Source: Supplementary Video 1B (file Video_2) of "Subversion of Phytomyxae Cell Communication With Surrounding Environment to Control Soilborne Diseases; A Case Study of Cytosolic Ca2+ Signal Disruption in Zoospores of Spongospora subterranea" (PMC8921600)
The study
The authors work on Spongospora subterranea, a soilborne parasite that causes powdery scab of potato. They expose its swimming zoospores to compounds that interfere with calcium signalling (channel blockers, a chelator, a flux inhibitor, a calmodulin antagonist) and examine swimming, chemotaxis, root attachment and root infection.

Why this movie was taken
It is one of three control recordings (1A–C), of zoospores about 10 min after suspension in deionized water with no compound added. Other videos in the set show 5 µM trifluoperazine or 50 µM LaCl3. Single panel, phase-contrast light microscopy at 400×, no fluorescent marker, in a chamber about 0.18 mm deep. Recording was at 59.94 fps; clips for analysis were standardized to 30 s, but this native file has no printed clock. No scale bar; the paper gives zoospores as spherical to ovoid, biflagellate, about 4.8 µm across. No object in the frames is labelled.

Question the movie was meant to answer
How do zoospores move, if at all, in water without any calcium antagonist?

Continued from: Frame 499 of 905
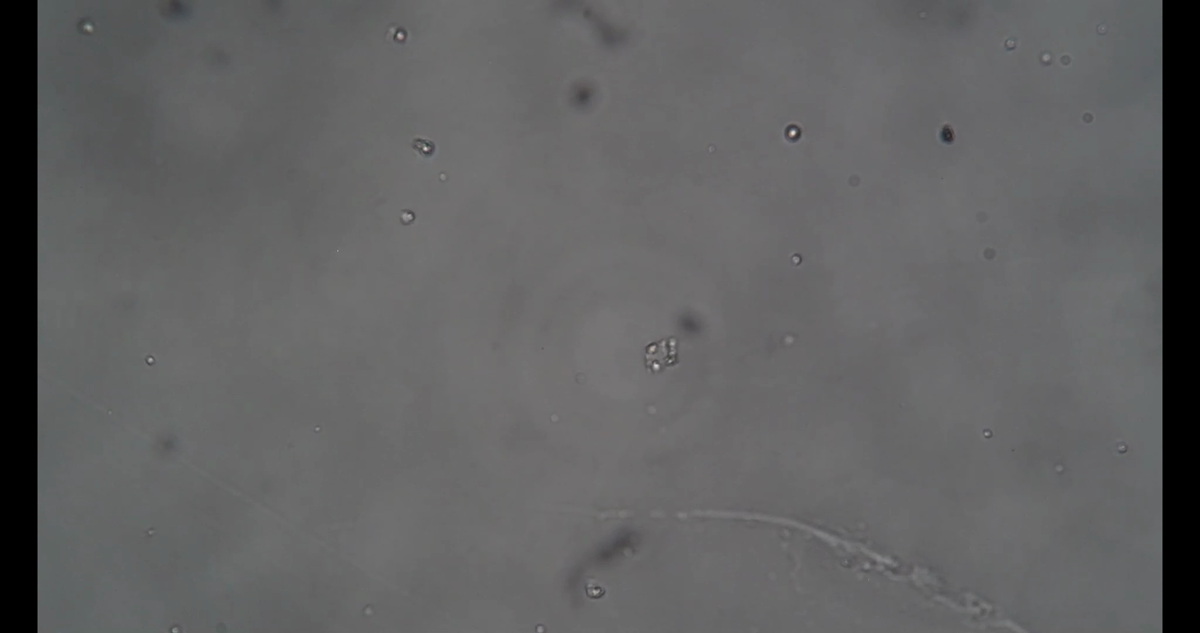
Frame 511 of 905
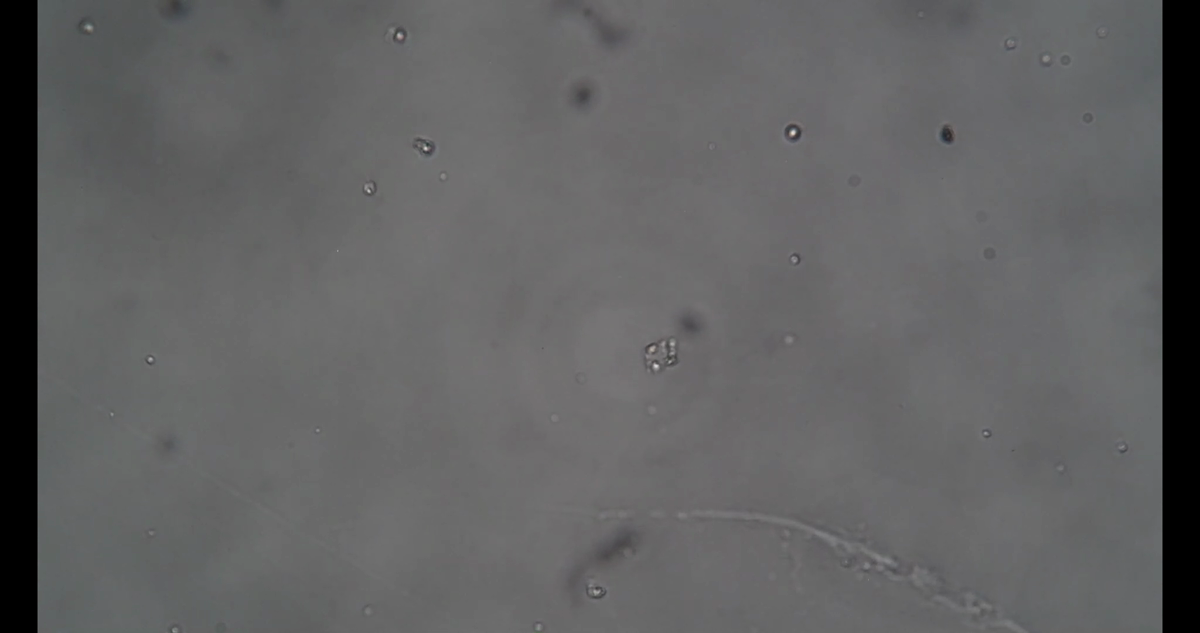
The zoospore is swimming at nearly full speed. It crosses the bottom of its loop heading left, then curves to climb almost straight up the left side, clockwise as before. It covers more than three and a half cell diameters in 12 frames, roughly 85–90 µm/s at 59.94 fps. This is close to its early speed, so the stalls of the previous interval have not lowered its thrust. Its heading turns about 90 degrees, a little more than the 75 expected for a 57-frame loop, in keeping with the recent tighter circuits.

The cell is now several diameters from the lobed body. Recovery away from that body fits contact or local drag slowing it there, but fluctuating flagellar thrust could do the same. Either way, the steering asymmetry persists without any reversal, so the motor is not running down steadily.

The cell stays visible, and other small bodies, including the faint discs on the right, keep their places: there is no second swimmer or appreciable flow.

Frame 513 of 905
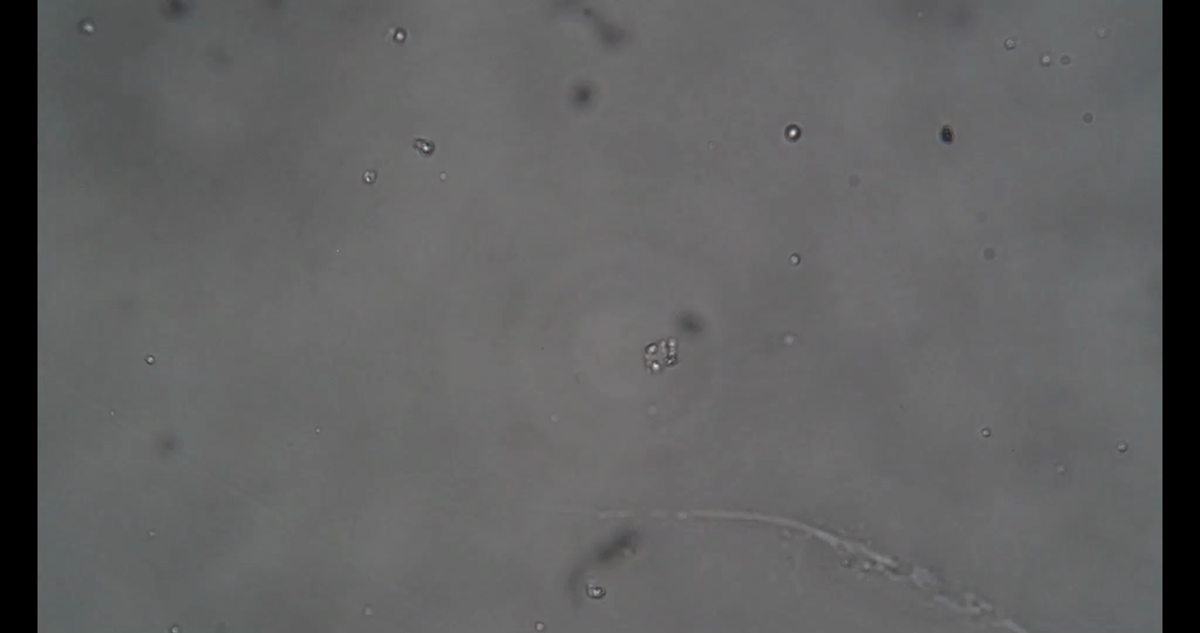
The zoospore swims on without a break. It climbs almost straight up the left side of its loop, as its clockwise bias predicts. It covers about 0.8 of a cell diameter in two frames; these fall on one of the long steps in the file's uneven timing, and allowing for that its speed is about 90 µm/s at 59.94 fps. That matches the previous interval and shows no lapse in flagellar thrust.

The cell stays clear and similar in size, so a large change in depth is unlikely here. It is still more than four cell diameters from the lobed body, and full speed away from it fits contact or local drag as the cause of the earlier slowing. A change in flagellar beat remains possible.

The bodies on the right do not shift appreciably, again showing neither flow nor a second swimmer.

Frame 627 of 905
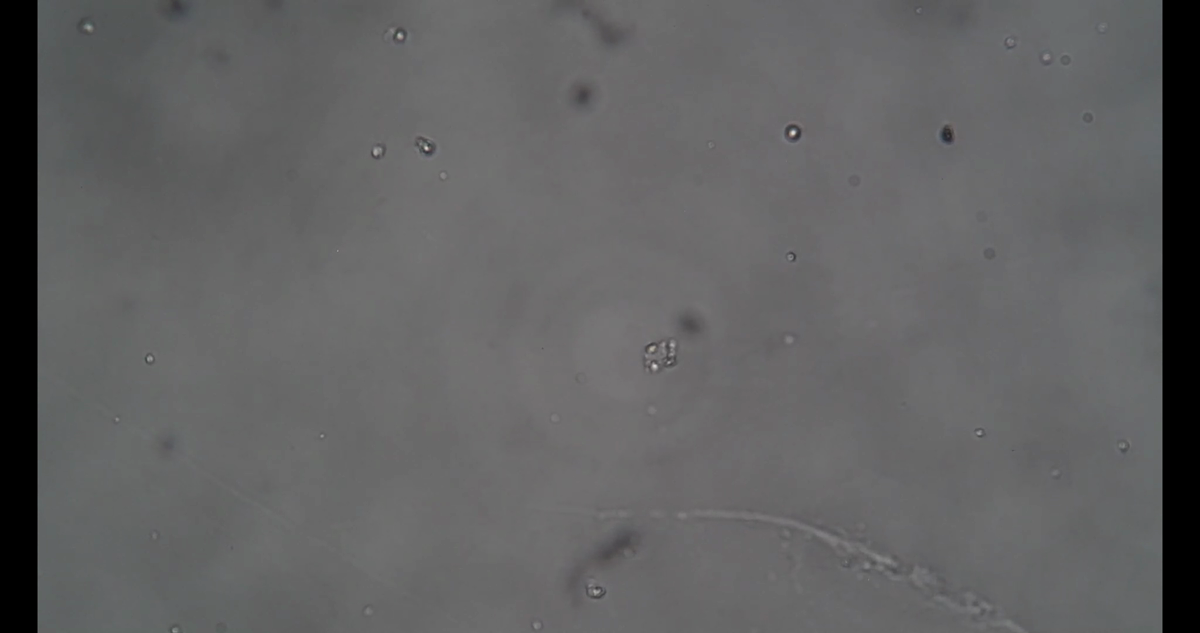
The zoospore runs into the lobed body and stays against it for more than a second, its strongest stall so far, then frees itself and swims on. It curves up to the left end of that body and stops there, nearly motionless for about 0.4 s at 59.94 fps. As it edges from the left to the upper left, the lobed body swings with it, its narrow end staying turned toward the zoospore, so the two are in mechanical contact and perhaps briefly stuck together. The zoospore then slips across the body, losing its own outline for a moment, and reappears at the lower right. There it is held again for roughly half a second before pulling off, crossing the tiny body and rounding the bottom at about 70 µm/s.

The sampled direction is still clockwise, but this circuit takes about 114 frames (1.9 s) instead of 50–57; almost all the delay is spent in contact. Quick recovery after release favours adhesion or drag opposing the flagella over fading motor power. A flagellum may have stuck, or contact may have changed the beat, but neither flagella nor calcium is visible.

The lobed body keeps its place after turning. Other small bodies shift less than a diameter, with no second swimmer.

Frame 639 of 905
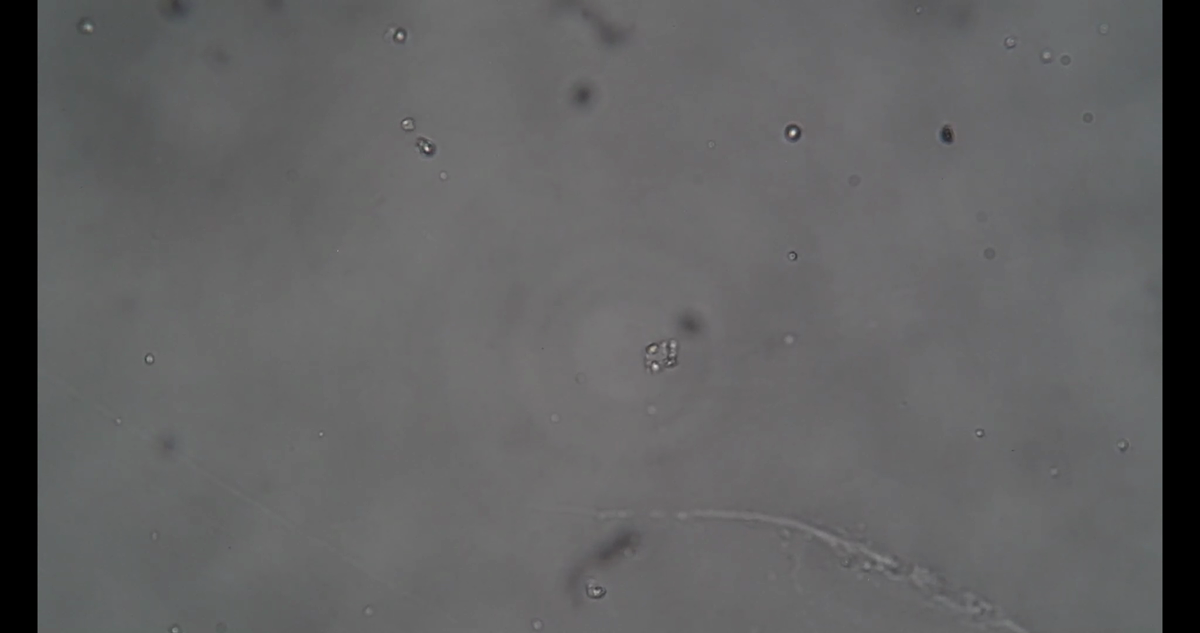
The zoospore has fully escaped its last encounter and is circling normally again, so that contact did not damage its swimming or trigger visible encystment. It climbs from the left of the lobed body, then bends up and right, and ends heading almost level across the top of its loop. It covers about three cell diameters in 12 frames, roughly 70 µm/s at 59.94 fps, and turns about 80 degrees, about what a 57-frame circuit predicts. Its flagella have therefore probably recovered their usual asymmetric beat, and the long circuit was an interruption rather than a new rhythm.

The cell now passes within about two diameters, centre to centre, of the lobed body without a clear slowdown. If that body caused the earlier stall, it must act mainly at closer range or on contact. The zoospore pales slightly near the top, as before, probably from depth or tilt. The lobed body, no longer pushed, keeps its orientation, so its earlier swing came from the swimmer. No second swimmer appears.

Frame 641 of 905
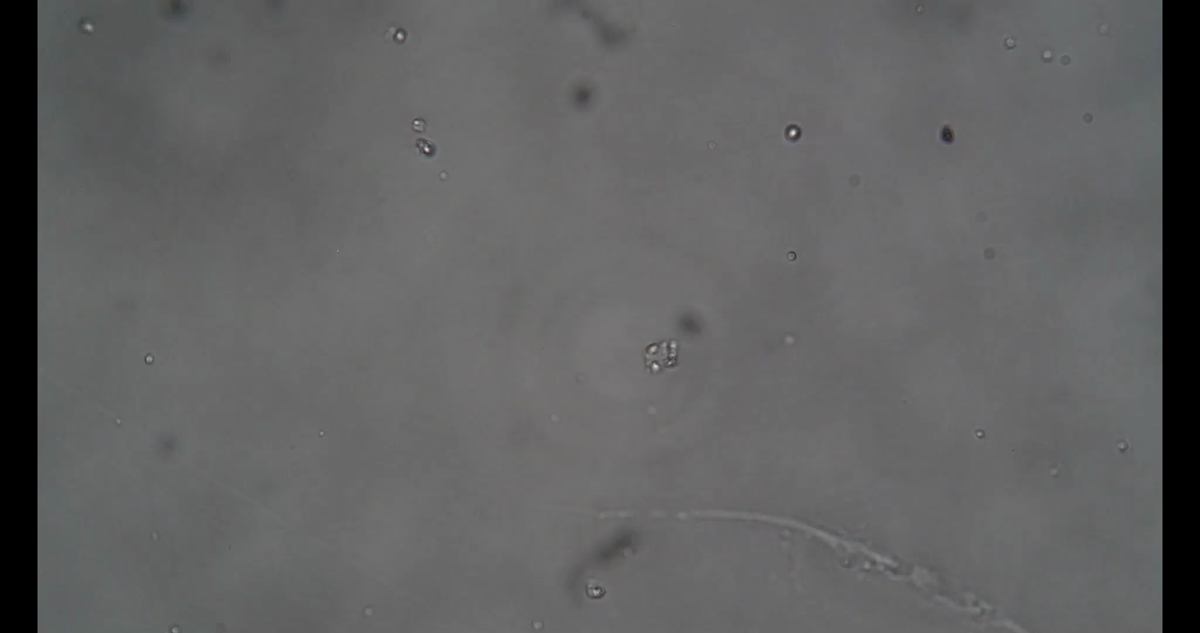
The zoospore keeps full thrust as it passes close above the lobed body. It moves almost level to the right, as its clockwise turn across the top of the loop predicts, and covers about 0.7 of a cell diameter in two frames. These fall on one of the long steps in the file's uneven timing; allowing for that, its speed is about 80 µm/s at 59.94 fps, slightly above the previous interval. The step shows no lapse in flagellar beating.

The gap to the lobed body narrows from about two diameters to one and a half, centre to centre, still without slowing. This strengthens the idea that the longest stall needed contact or near-contact, because drag from a neighbour should weaken quickly with distance. The cell could also be passing at another depth, so the true gap may be larger.

The bodies on the right hold their places, so neither flow nor a second swimmer appears there.

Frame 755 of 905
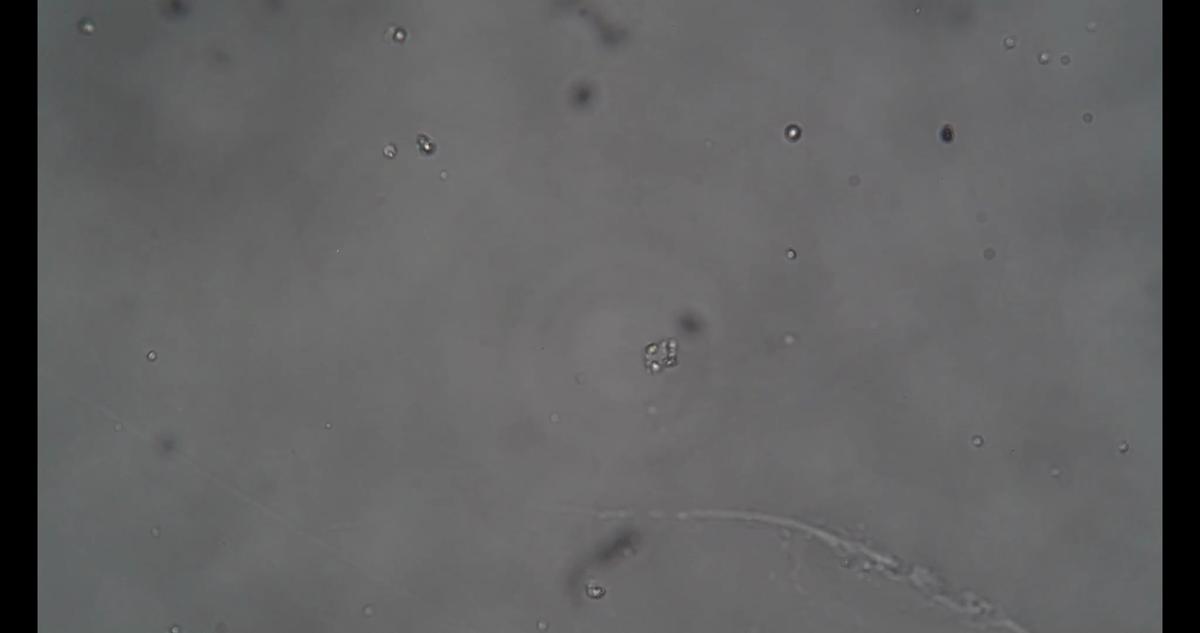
The zoospore is caught beside the lobed body again, turns that body as it works around it, then recovers its clockwise circling. It rounds the upper right of the body and slows at the lower right, where it creeps for about 0.7 s at 59.94 fps. For much of that time it lies two or more diameters from the lobed body, centre to centre, but only about one from the tiny body. It then edges back against the lobed body and passes along its underside and up its left side, nearly touching throughout. As it does so, the lobed body swings clockwise by roughly 40 degrees, so the zoospore is pushing or pulling on it.

The circuit takes about 78 frames instead of 50–57. Once clear above the body, the zoospore swims at about 75 µm/s and the next circuit is back to about 56 frames. It fades at the lower right as it crosses the tiny body, stays faint along the bottom and regains contrast on the left, about two and a half diameters away.

Slow creeping without cell-body contact could reflect the longer flagellum catching on a neighbour or on unseen material, or a change in beat; no flagellum is visible. Repeated recovery argues against exhaustion. Other small bodies shift under a diameter, so no second swimmer appears.

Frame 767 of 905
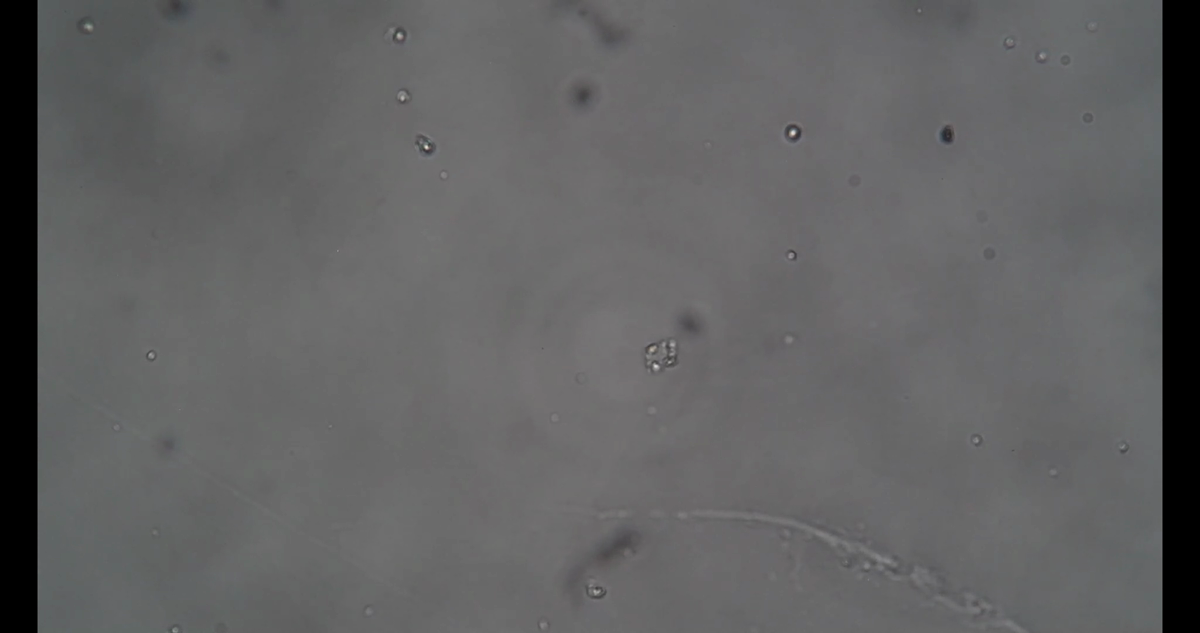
The zoospore has fully recovered from its last encounter and is swimming away from the lobed body at its usual speed. It climbs almost straight up, then bends up and right, still clockwise, covering about four cell diameters in 12 frames, or roughly 90–95 µm/s at 59.94 fps. Both flagella are therefore probably delivering full thrust, and this encounter also left no lasting loss of motility.

The cell turns about 70 degrees, close to the 75 expected for a 57-frame circuit, so its flagellar asymmetry is also back to normal. It brightens as it climbs, probably from a small change in depth or tilt.

The lobed body now keeps nearly the same orientation, while the bodies on the right barely move, showing no appreciable flow or second swimmer.

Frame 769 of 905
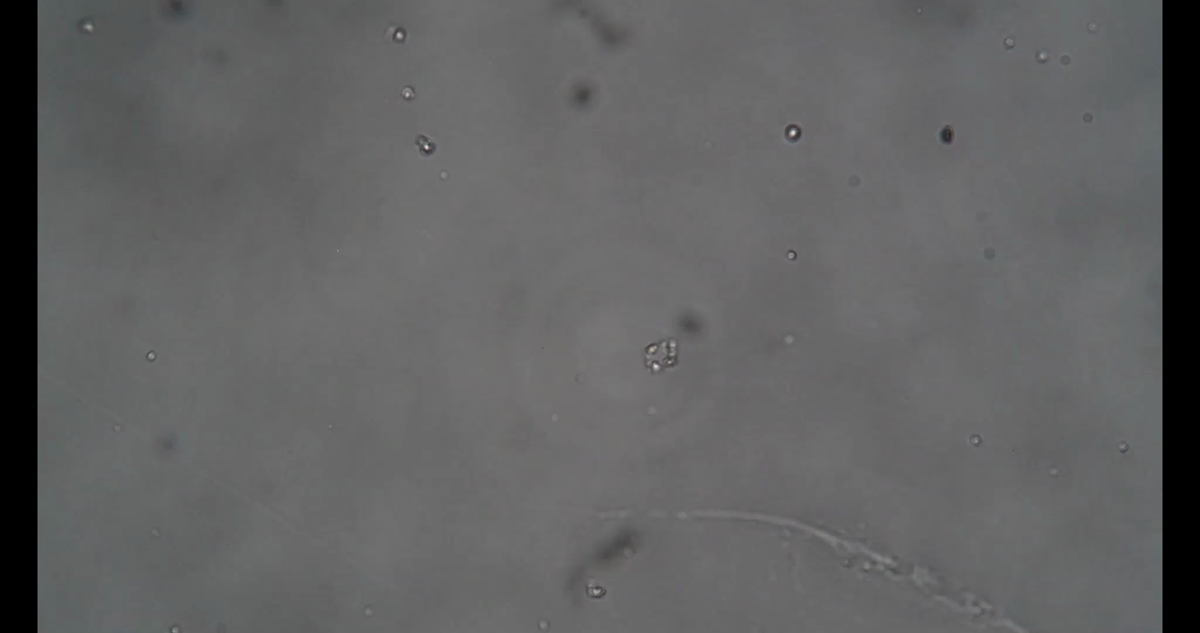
The zoospore keeps swimming without a pause. It moves right and slightly up, flatter than its earlier climb, as its clockwise bias predicts. It advances a little under half a cell diameter in two frames, but these fall on one of the short steps in the file's uneven timing; allowing for that, its speed is still roughly 80–95 µm/s at 59.94 fps. That is its usual looping speed, so no new stall is developing. The interval is too brief to measure curvature or show a real change in thrust.

The cell is now almost four diameters from the lobed body and moving around it rather than toward it. Sustained speed at this distance fits stalls that need close approach, but does not separate drag from flagellar contact or a changed beat. The bodies on the right hold their places, showing neither flow nor a second swimmer there.

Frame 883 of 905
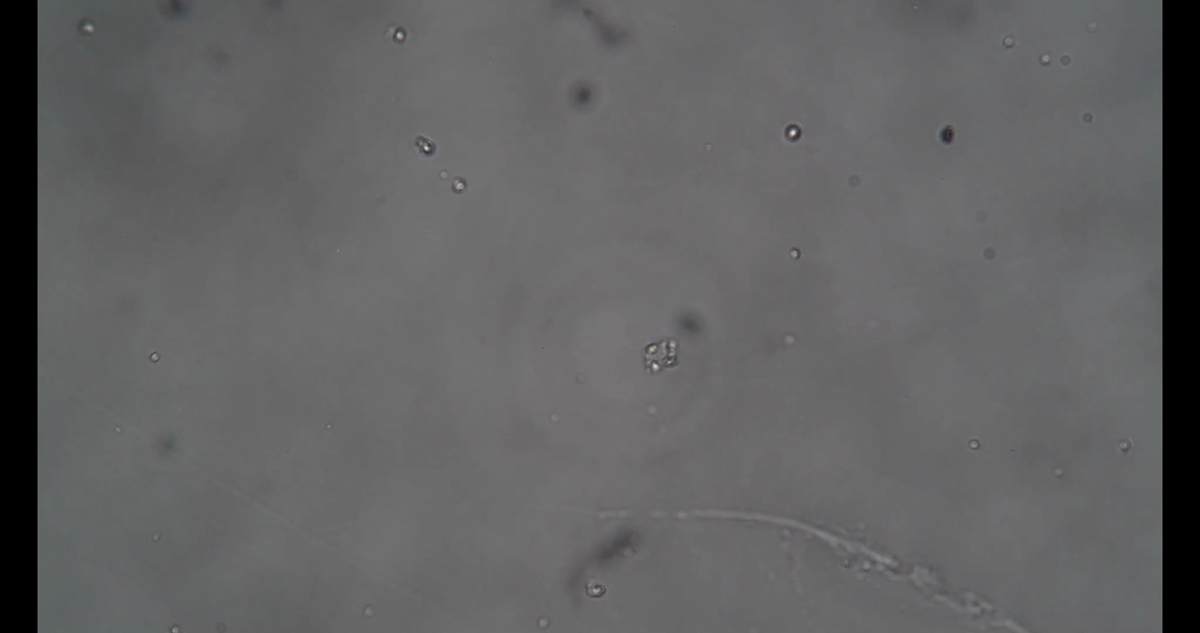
The zoospore makes one more complete clockwise circuit, now looping around the lobed body, and then stalls again. It passes the top, right, bottom and left and returns to the top about 66 frames later, slower than its usual 50–57, at 60–80 µm/s by 59.94 fps. Flagellar thrust and steering asymmetry still look healthy. The cell turns from pale to dark-centred across the upper right, fades as it passes the tiny body and brightens along the bottom. It pales again at the next top, so depth or tilt is again changing around the loop.

After a second pass over the top it comes down the right side, then creeps for the last 20 frames or so at about 15–20 µm/s, edging down by roughly one diameter on a direct path. This weakens my focus on the lobed body: the zoospore passes within about two diameters of it without stopping, then stalls three and a half diameters away. The tiny, stationary body lies only about one and a half diameters from the creeping cell, in the same lower-right region as several earlier slowdowns. It, or unseen material there, may be snagging a flagellum or adding drag; a transient beat change remains possible.

Other small bodies shift less than a diameter, so no second swimmer appears.

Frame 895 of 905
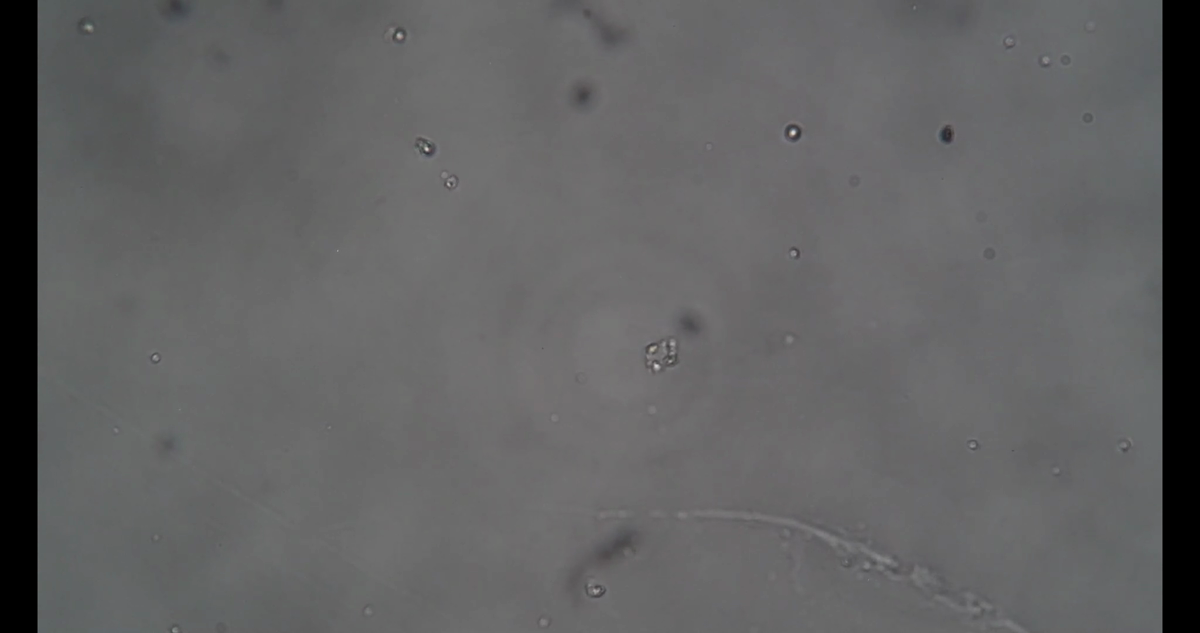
The zoospore is still stalled beside the tiny body, but it is not inert. It barely moves for the first few frames, edges left and slightly down, then left and up, ending almost against that body. The net shift is only about 0.6 of a cell diameter in 12 frames, roughly 3 µm in 0.2 s, or 15 µm/s at 59.94 fps. That is less than a fifth of its usual speed, yet some ten times what Brownian motion would give, so the flagella probably still produce some thrust. The small path bends clockwise, as if the steering bias persists, although the steps are near the measurement limit.

The gap to the tiny body roughly halves, so the cell is not pivoting on a rigid tether of fixed length; a flexible flagellum caught there, added drag or a weakened beat remain possible. The cell also pales, probably by tilting or changing depth, and this alone does not indicate encystment. Other small bodies barely shift, so flow did not carry it.

